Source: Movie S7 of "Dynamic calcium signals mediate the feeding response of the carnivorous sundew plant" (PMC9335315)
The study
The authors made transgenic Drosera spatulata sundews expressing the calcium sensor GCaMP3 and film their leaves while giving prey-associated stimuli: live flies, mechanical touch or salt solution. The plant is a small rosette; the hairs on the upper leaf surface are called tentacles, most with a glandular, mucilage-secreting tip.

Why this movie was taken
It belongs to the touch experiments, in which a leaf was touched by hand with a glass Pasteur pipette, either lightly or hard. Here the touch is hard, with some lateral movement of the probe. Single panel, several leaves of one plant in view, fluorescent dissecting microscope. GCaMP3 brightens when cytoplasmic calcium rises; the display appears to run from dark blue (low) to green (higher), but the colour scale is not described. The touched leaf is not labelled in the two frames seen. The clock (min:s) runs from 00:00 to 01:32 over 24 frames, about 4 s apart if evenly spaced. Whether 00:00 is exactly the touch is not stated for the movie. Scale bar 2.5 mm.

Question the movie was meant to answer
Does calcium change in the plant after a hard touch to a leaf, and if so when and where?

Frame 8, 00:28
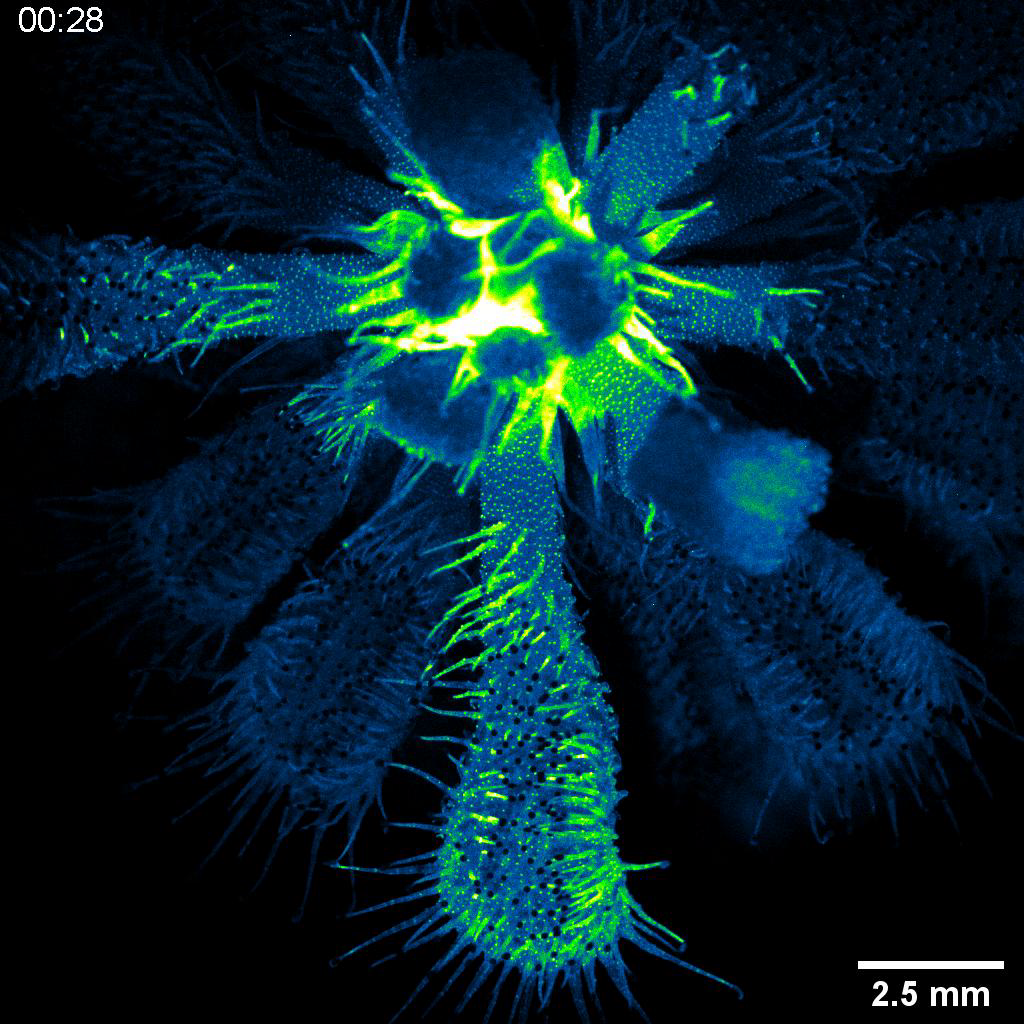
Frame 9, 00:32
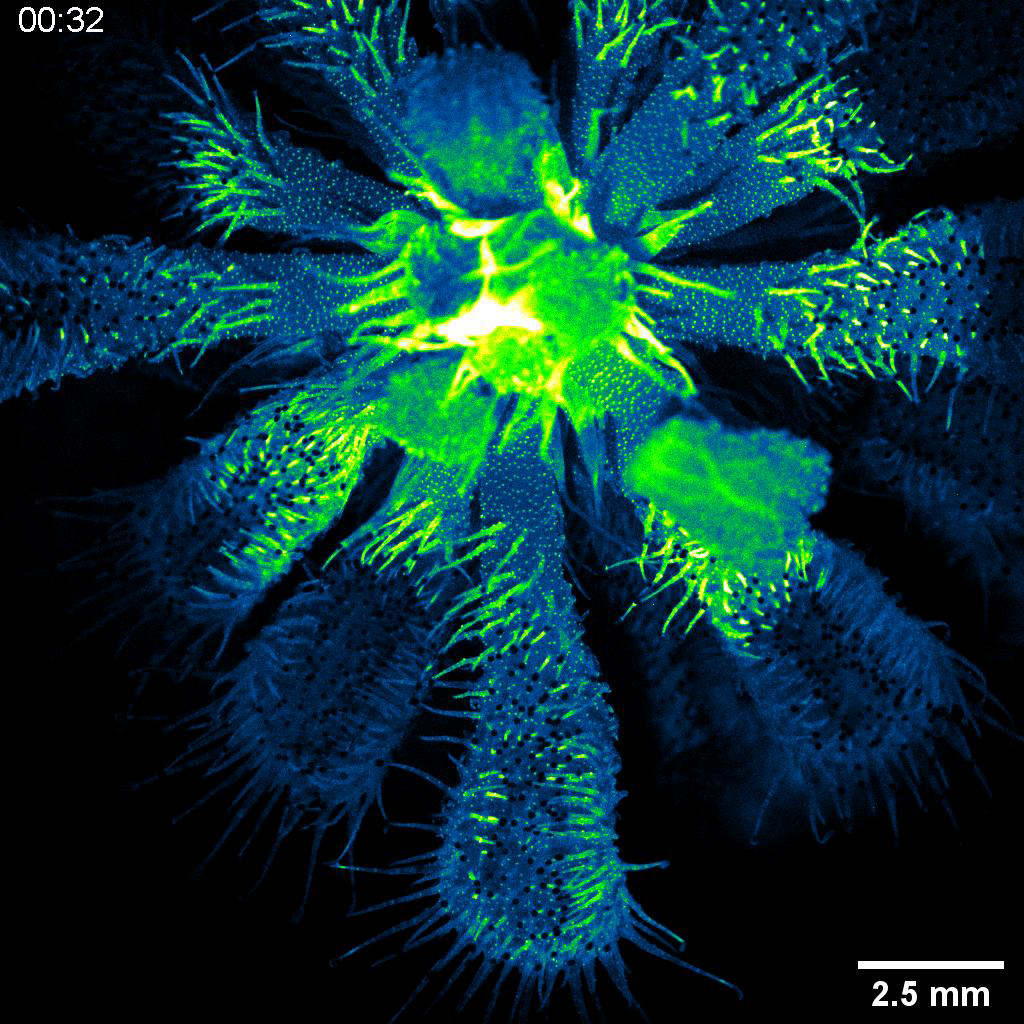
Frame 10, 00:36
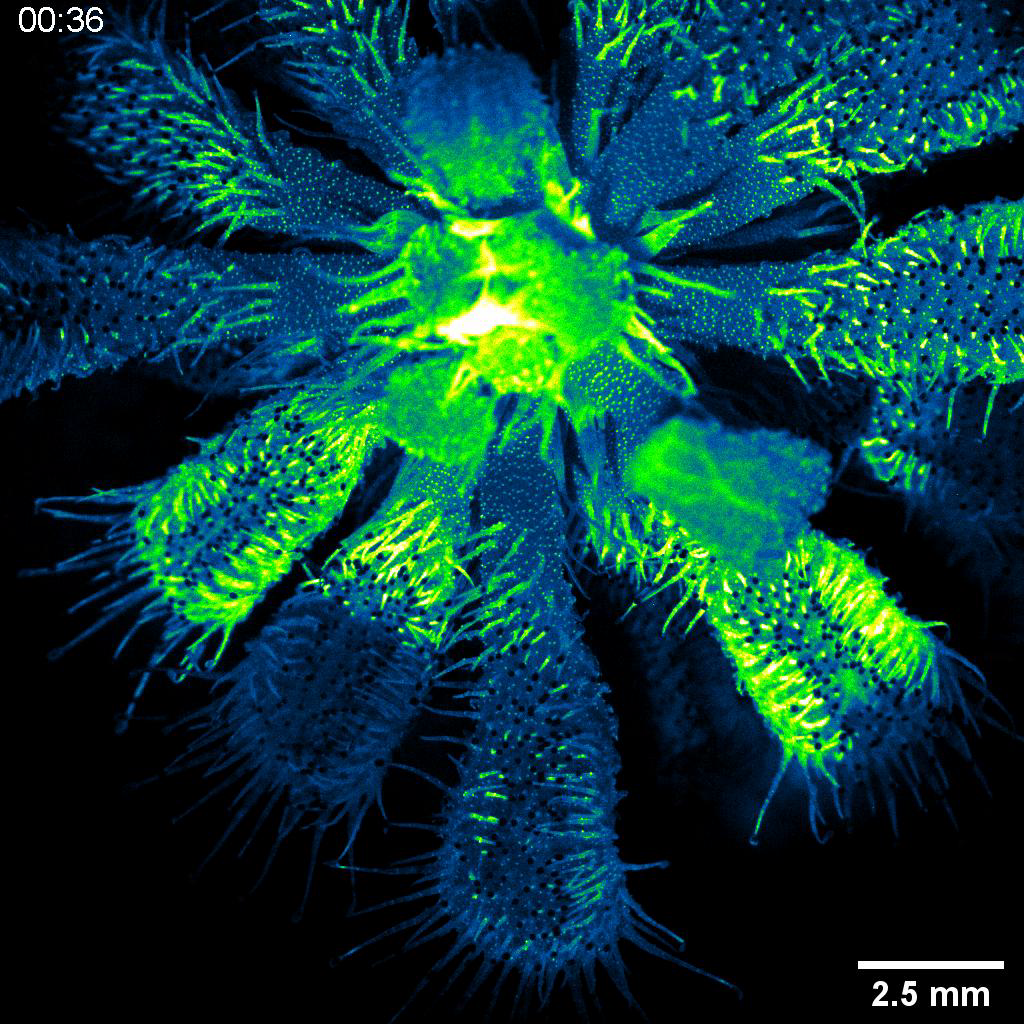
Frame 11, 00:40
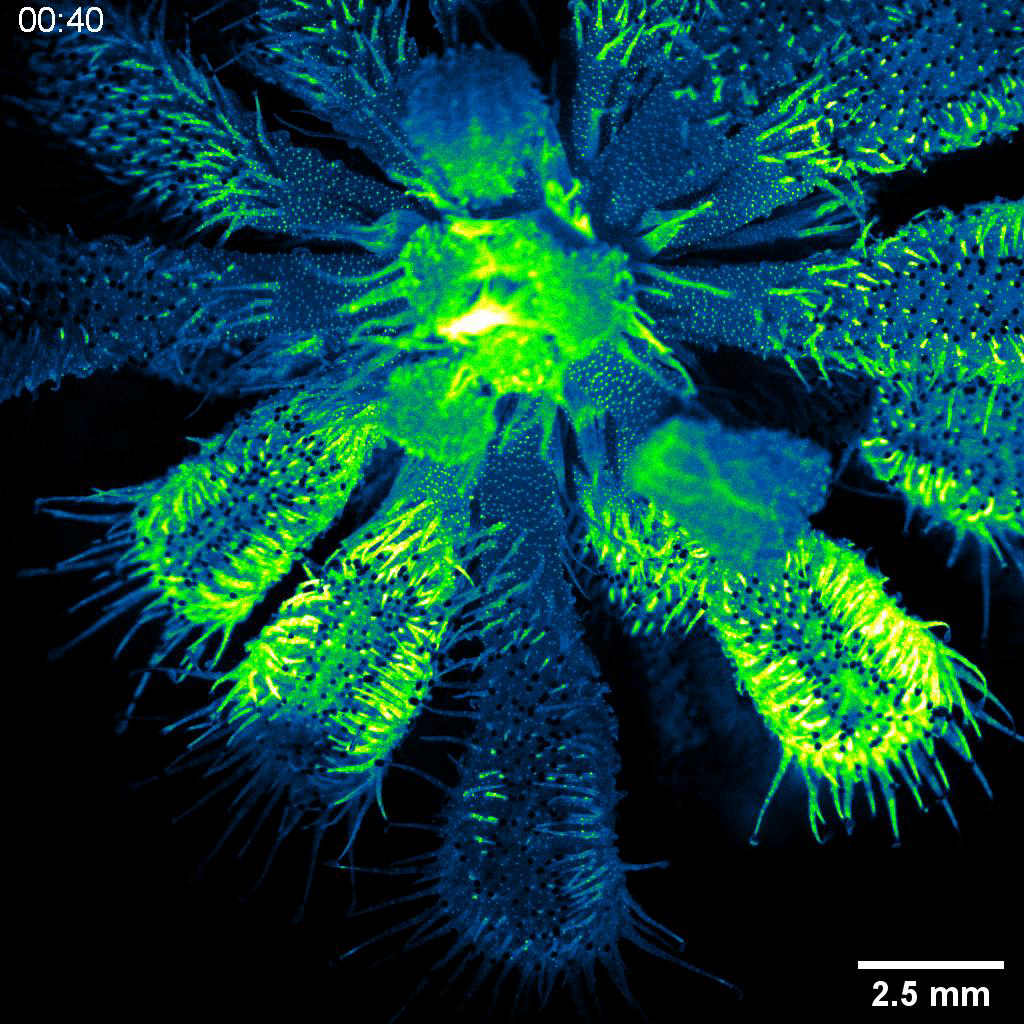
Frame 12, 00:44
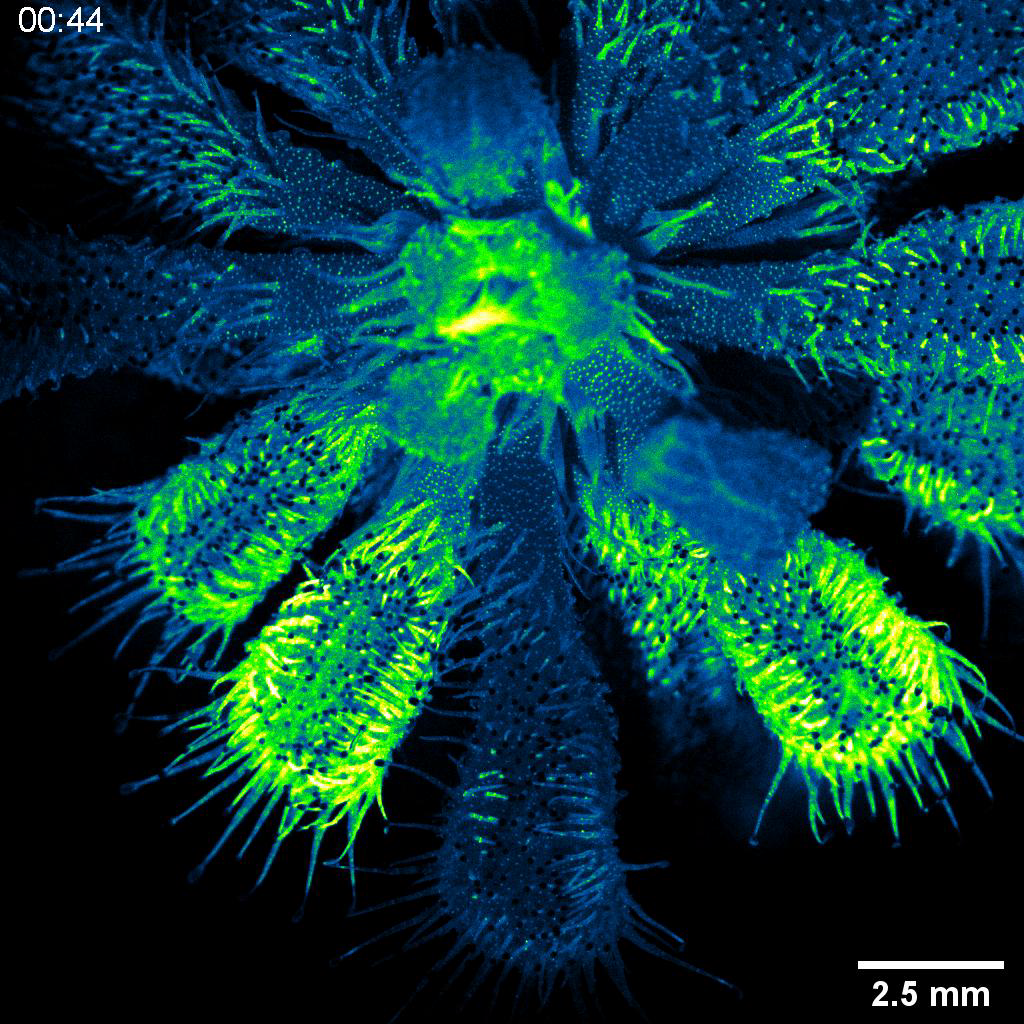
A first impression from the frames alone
The touched leaf's angular neighbours respond later than leaves across the rosette. At 00:28 petioles and blade tentacles on the far side are already lit while the flanking leaves are dim. The flanking blades fill only at 00:36-00:44. Arrival therefore does not follow distance between leaves. In a spiral rosette, leaves adjacent in angle need not be adjacent in age or share vein strands, so vascular connections could set latency. Unlike strict vein-guided exclusion, every leaf is eventually reached, so the wiring may set delay rather than access.

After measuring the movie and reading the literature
Lower sundew leaves tend to light later
In one sundew touched hard once, calcium filled four large leaves beside the touched leaf late, but a fifth, young neighbour was among the first and some lower leaves on the far side were late too, so angle to the touched leaf does not set the order; a leaf's layer fits somewhat better, and the cause is untested.

The tests that would settle this cannot be run: leaf numbers, vein connections, side views, other touched leaves and a second plant are not in the movies. Two tests of my own reading also failed: leaf layer does not predict when the wave reaches the leaf bases (p 0.53) or its speed inside leaves (p 0.17).

A sundew leaf touched hard sends a calcium wave into the rosette centre and out into the other leaves. The first reader saw that leaves beside the touched leaf fill later than leaves across the plant, and proposed that vein connections set the delay.

The lag is real for four of five neighbours in this one plant. At 00:28 the west leaf is lit almost 8 mm from the centre and the east leaf to about 5 mm, while the flanking blades are dark. The left flank fills by 00:44, the right flank by 00:40 and a blurred leaf on the right by 00:48. The image does not drift. The same plant touched gently shows no spread.

The fifth neighbour, a young curled leaf, is among the first of all (26.1 s, against 26.0 s west and 26.2 s east). Several far-side leaves lying under others are also late, 29.5 s or more, although the dark region under the east leaf is early, 27.8 s. Traced back towards the centre, arrival does not depend on angle (p 0.70), but these values are noisy at 4 s per frame.

Lower layer fits better than angle over the whole rosette: 9 of 10 lower regions reach half-rise in frame 9 or later, while 5 of 8 upper regions do so in frame 8; angle adds nothing once layer is known (p 0.78) and layer adds to angle (p 0.007). Without two dim regions the effect is 3.3 s, under one frame. On the far side alone, angle explains as much as layer, and the two are confounded (rho -0.58). Layer was judged by eye after seeing the maps. An earlier fit omitted the early region under the east leaf; these numbers include it.

So the angular rule is not supported, the layer rule is a lead at about 45%, and age, hidden path, tilt and wiring are untested causes. The nearest paper I opened, in Arabidopsis, finds same-side leaves favoured. The source paper prints the lag in Fig. 1E without remarking on it in the passages read, and measured speed only in the touched leaf.

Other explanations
1. Projection and hidden path, about 45% as a main cause of the lag (overlaps the layer reading): lower leaves may droop and their petioles pass under young leaves. For: R0 is blurred, L1 and R1 bases are covered. Against: R0 would need several-fold foreshortening to match E (inference).
2. Vascular wiring sets delay (first reader), about 15%, untested. For: order does not follow straight-line distance; all leaves in view are reached. Against: in Arabidopsis the same-side leaf n+5 responds and opposite-side n+4 hardly does, which does not predict late flanks.
3. Chance arrangement in one plant with 4 s frames, about 25%; layer and angle cannot be cleanly separated here.
4. Display or threshold artefact, about 5%. The colour table is non-linear and clipped, but onsets are fractions of each region's own peak and the result holds at 25%.
5. Scattered light: can advance dim regions, perhaps including the early one under E; cannot delay them.
Percentages overlap because causes can combine.

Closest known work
Nearest: PMC12411437 (opened, passages): Arabidopsis; wounding leaf n gives a response in n+5 on the same side, little or none in n+4 on the opposite side; GCaMP3 timing in young and older leaves after root wounding. Same: leaf-specific systemic wound response. Differs: there some leaves are left out; here all leaves in view respond and four large near leaves lag. Left as new: only the unreported order of leaves in one sundew.
PMC9335315 (opened): same movie; the wave, not the order. 
PMC6218591 (opened, passages): jasmonates follow vascular links (n+/-5, n+/-8 direct); cites calcium doing the same. Hormone amounts, not arrival times. 
PMC4399992 (search abstract only): vascular architecture predicts induced responses in Arabidopsis. 
PMC10975207 (opened, passages): signal to an adjacent Arabidopsis leaf. 
PMC9586480 (opened; my terms gave no match). 
PMC9663552 (opened, passages): Mimosa; no leaf-age order seen.

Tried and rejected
Drift, repeated frames: none. Angle: holds for blades at 420 px, not at 300 px, not at extrapolated bases, not once layer is included over the whole rosette, but it does add on the far side alone. Layer as a predictor of base arrival (p 0.53) or in-leaf speed (p 0.17): failed. Angle within lower leaves only (rho -0.24, p 0.51) or upper only (rho 0.45, p 0.26): nothing. Response duration against arrival: none. First fit of 17 regions: superseded, because it omitted an early lower region. Golden-angle leaf numbering: not used, age order cannot be read. S8 as a repeat: field too small.

